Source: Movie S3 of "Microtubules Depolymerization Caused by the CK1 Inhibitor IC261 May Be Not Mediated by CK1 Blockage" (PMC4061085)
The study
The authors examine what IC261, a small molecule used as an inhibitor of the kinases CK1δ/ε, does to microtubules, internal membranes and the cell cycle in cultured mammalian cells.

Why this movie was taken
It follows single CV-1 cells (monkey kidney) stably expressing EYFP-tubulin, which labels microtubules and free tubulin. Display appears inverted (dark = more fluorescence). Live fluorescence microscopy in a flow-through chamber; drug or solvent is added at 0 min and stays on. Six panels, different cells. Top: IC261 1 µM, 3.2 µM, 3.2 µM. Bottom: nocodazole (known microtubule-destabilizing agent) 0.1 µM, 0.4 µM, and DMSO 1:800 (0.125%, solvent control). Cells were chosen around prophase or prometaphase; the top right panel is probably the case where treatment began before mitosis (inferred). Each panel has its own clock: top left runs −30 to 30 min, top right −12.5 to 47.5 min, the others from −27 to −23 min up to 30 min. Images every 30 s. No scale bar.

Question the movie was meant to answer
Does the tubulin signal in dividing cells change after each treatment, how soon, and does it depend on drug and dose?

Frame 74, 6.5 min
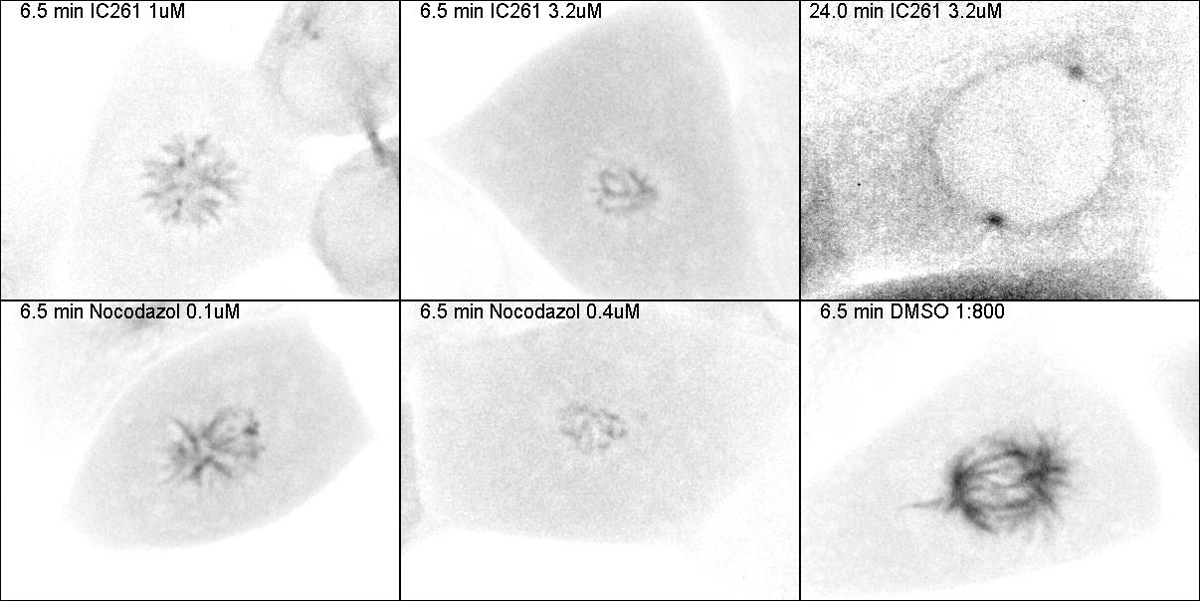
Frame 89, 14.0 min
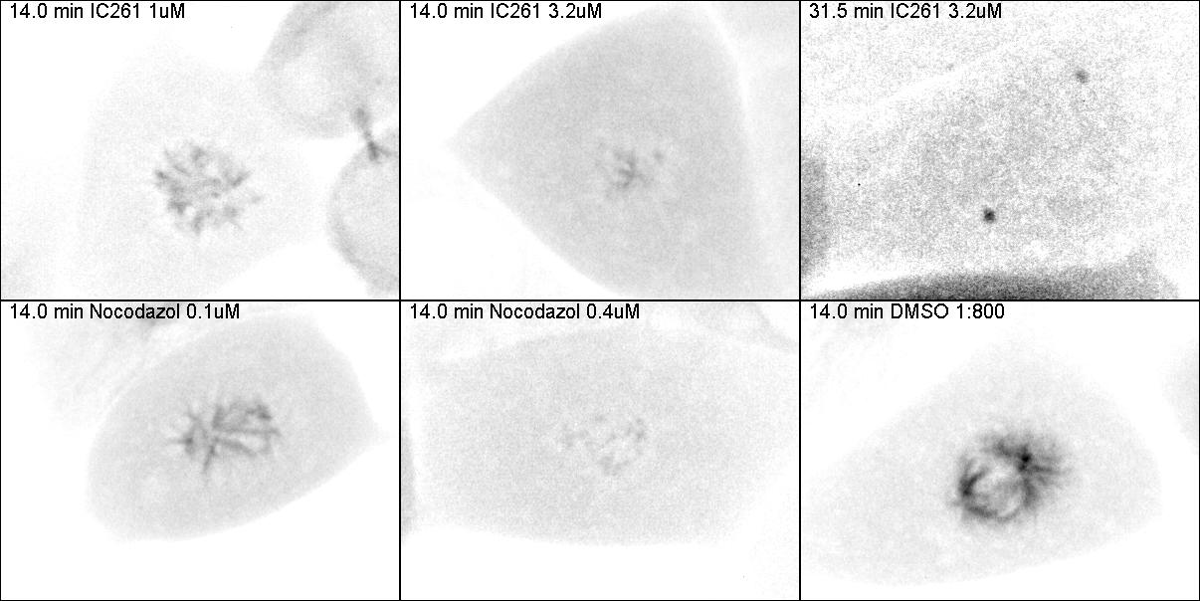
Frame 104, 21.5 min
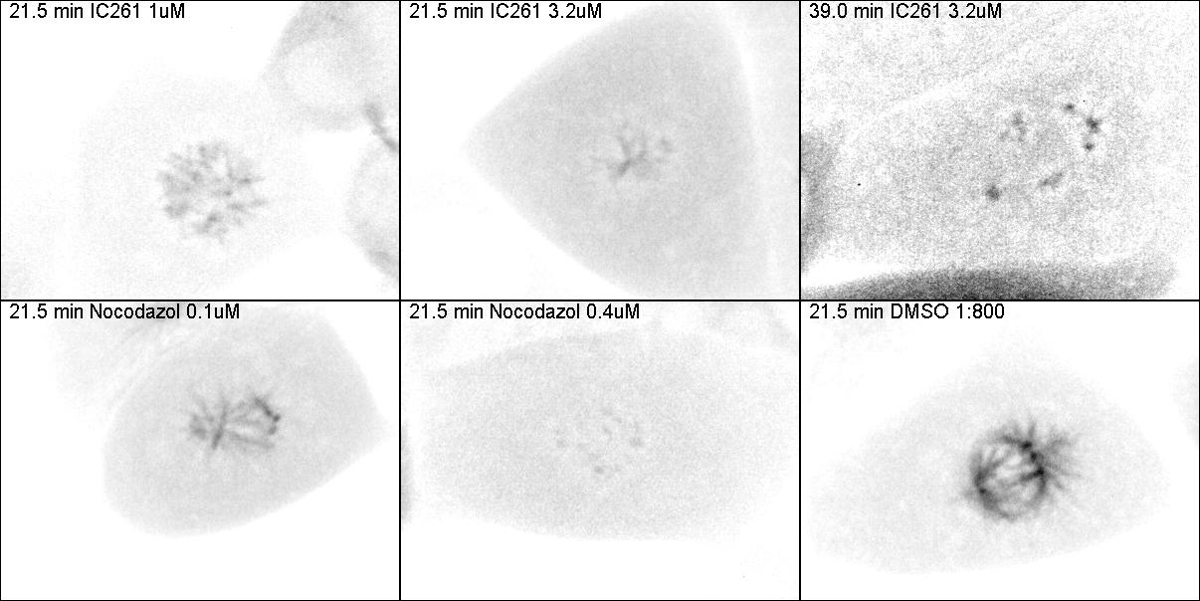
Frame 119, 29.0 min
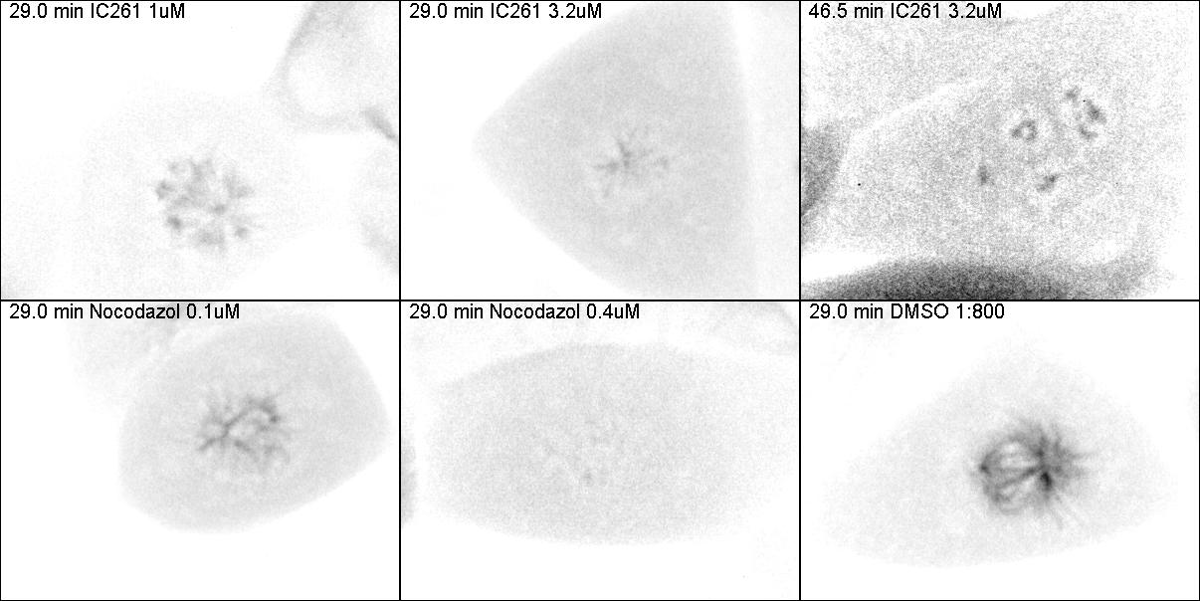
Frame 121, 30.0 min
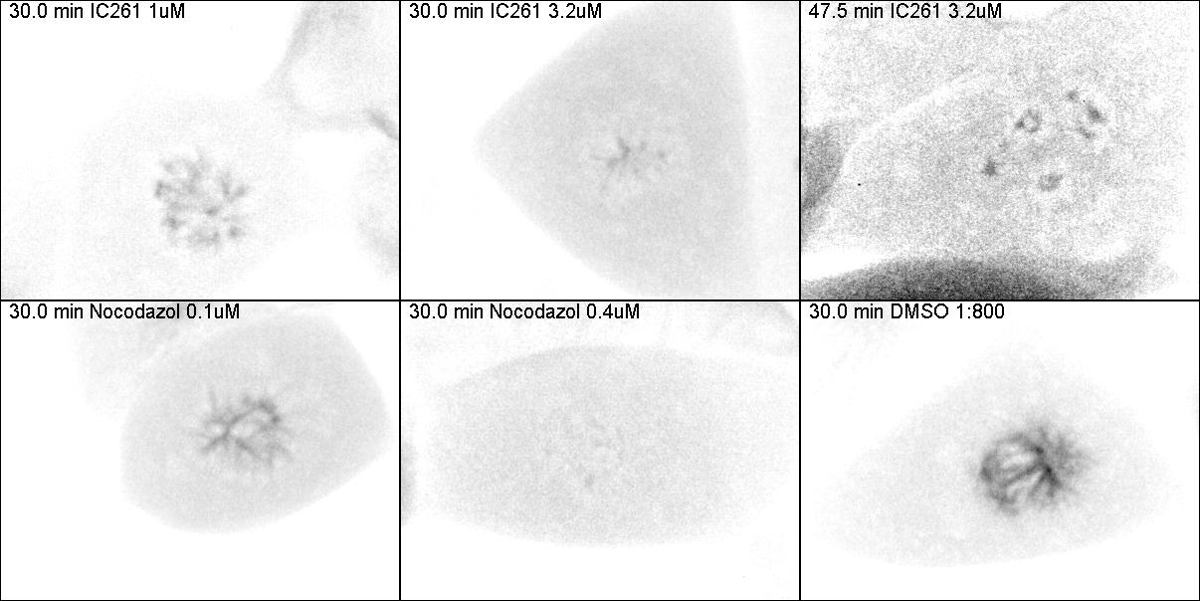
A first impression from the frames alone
Tubulin clusters appear well after nuclear opening, in continuous IC261, and remodel into pale-centred rings. Seen: nearly all resolvable microtubules are gone by about 12.5 min and the nucleus fills with tubulin by about 25 min. The area then stays empty apart from two compact foci until about 32.5 min. New foci and short lines appear over the next minutes, away from those foci, and at least two clusters open into small rings. Known: chromatin and kinetochores can nucleate or stabilise short microtubules through RanGTP and Aurora B. Inference: a chromatin-linked pathway tolerates a dose that blocks centrosomal asters and needs several minutes to build up. Rings could be stubs around clumped chromosomes. Other possibilities are non-microtubule tubulin assemblies or fragmented pericentriolar material. The delay and the rings are not explained by simple tubulin sequestration.

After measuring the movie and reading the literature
Late tubulin clusters form without a spindle
In one monkey kidney cell that entered mitosis in a microtubule-dissolving drug, small tubulin clusters appeared about eight to nine minutes after the nucleus opened, and one of about four clusters became ring-like; what the clusters are made of and what they sit on was not tested.

The decisive tests cannot be run on these files: there is no marker for chromosomes, kinetochores or growing microtubule ends, and only one focal plane. What follows is one cell, 1 of 1 in this condition. A second cell opening its nucleus in IC261, at 50 µM with taxol, formed no clusters, so the count over both is 1 of 2.

When a cell enters mitosis, microtubules can grow from the two centrosomes and also near chromosomes; the first usually hides the second. Here a monkey kidney cell opens its nucleus in a drug that has reduced its centrosomal microtubules to two compact foci.

The observation holds. Tubulin enters the nucleus at 24-25 min. In the next 16 of 16 frames only the two foci are detected. From 32.5 min, about 8-8.5 min after opening, dots and short lines appear elsewhere in the former nucleus, strengthen for about eight minutes and gather into about four clusters. One is filled at 39-40.5 min and ring-like from 41.5 min, its centre dropping from 84 to 23-41. My searched ring score does not prove a closed ring, because it was already high before the ring formed and at a filled cluster. A second ring is not confirmed. Clusters gain tubulin-poor halos, which the lower centrosomal focus almost lacks.

One measurement speaks for an optical contribution: the foci move together, 161 to 126 px, in the same three minutes. The neighbouring cell does not shift and signal rises gradually, so contraction is an unlikely full explanation, but z is missing.

The best reading is short microtubules near condensed chromosomes, gathering into mini-asters. Stubs at the chromosome mass in other treated cells, and regrowth from them after washout, fit, though those stubs are spindle remnants. The reader's stronger claim, a pathway tolerating a dose that blocks centrosomes, is not supported: centrosomal foci generally outshine the clusters until about 37 min. RanGTP and Aurora B are untested.

The source paper shows this same cell in Figure 4 row 4 and names 'several MT nucleating centers with short microtubules'. Delay, gathering and ring were not found there. The nearest paper opened reports non-centrosomal microtubules starting 9-13 min after nuclear opening in fly spermatocytes. The timing matches; the place does not, since those foci lay on envelope remnants.

So the finding is real and partly reported. What is left as new is a similar delay in one drug-held mammalian cell, and one ring-like cluster. Imaging DNA, kinetochores and EB1 in z-stacks, in several cells, would decide it.

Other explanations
1. Structures existed earlier and came into focus as the cell contracted (20%). For: single plane; foci move together exactly at onset. Against: lower focus keeps its brightness (97-124) from 25 to 33.5 min; no stage shift; signal rises for about 8 min; scattered dots merge. In the S4 cell the poles also approach without clusters appearing, so approach alone need not reveal clusters. Not excluded without z.
2. Nucleation on nuclear-envelope remnants (8%). For: the fly precedent has a similar delay and that site. Against: gathering and halos inside the former nucleus; no membrane or DNA marker.
3. Fragmented pericentriolar material (8%). For: two right-hand clusters arise next to the upper focus, and the foci weaken as clusters rise. Against: first dots lie away from both foci, which are still present. No marker.
4. Non-microtubule tubulin assemblies (4%). Against: none in interphase cells at 50 µM, and restricted to the former nucleus.
5. Falling drug level in the chamber: cannot be tested in this recording; the other 3.2 µM cell does not regrow its spindle, but it is a different recording.
6. Display artefact: unlikely, since a bright focus has almost no halo and objects persist over frames.

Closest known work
Nearest, opened: PMC317275, fly spermatocytes, asp mutation or colcemid. Same: tubulin foci appear in the nuclear region away from the asters only 9-13 min after nuclear opening, here about 8-8.5 min. Differs: meiosis, fly, colcemid inactivated by light, foci at envelope remnants and not at chromosomes, and they grow into spindles. Left as new: only that a similar delay is seen in one drug-held mammalian cell, with gathering and one ring-like cluster.
PMC4061085 (source, opened): same cell; nucleating centres named, dynamics and ring not described.
PMC8655040 (opened in part): destabiliser C75 in HeLa; microtubules partly regrow with drug present. Differs: existing spindles, no delayed clusters or rings in the parts read.
PMC9836086 (opened in part): introduction states RanGTP nucleation starts after nuclear opening.
Abstract only: PMC5832872 (prometaphase rosette), PMC7916759 (IC261-tubulin structure).
Memory, untested: kinetochore microtubules after nocodazole washout; star-like aggregates at low destabiliser doses (Jordan 1992, seen only as a citation).

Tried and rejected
Stage or frame jump at onset: rejected. Sharpening halo: unlikely. Searched ring score: rejected as a ring test because it also scores 36-45 on the cluster before it is a ring and 24-41 on the lower cluster. Two rings: only one supported. First spot threshold too loose, 7-16 objects in empty frames; replaced in a check. Gain views were blank for nocodazole and largely blank for S4 background; replaced by contrast-stretched means. Timing control: in the S4 DMSO cell the nucleus fills at about -5 min and centrosomal fibres cross it by -3 to -2 min, which would hide any late nucleation, so the delay has no usable untreated control. Ten searches of openly licensed abstracts found no report of the ring; this is limited coverage.

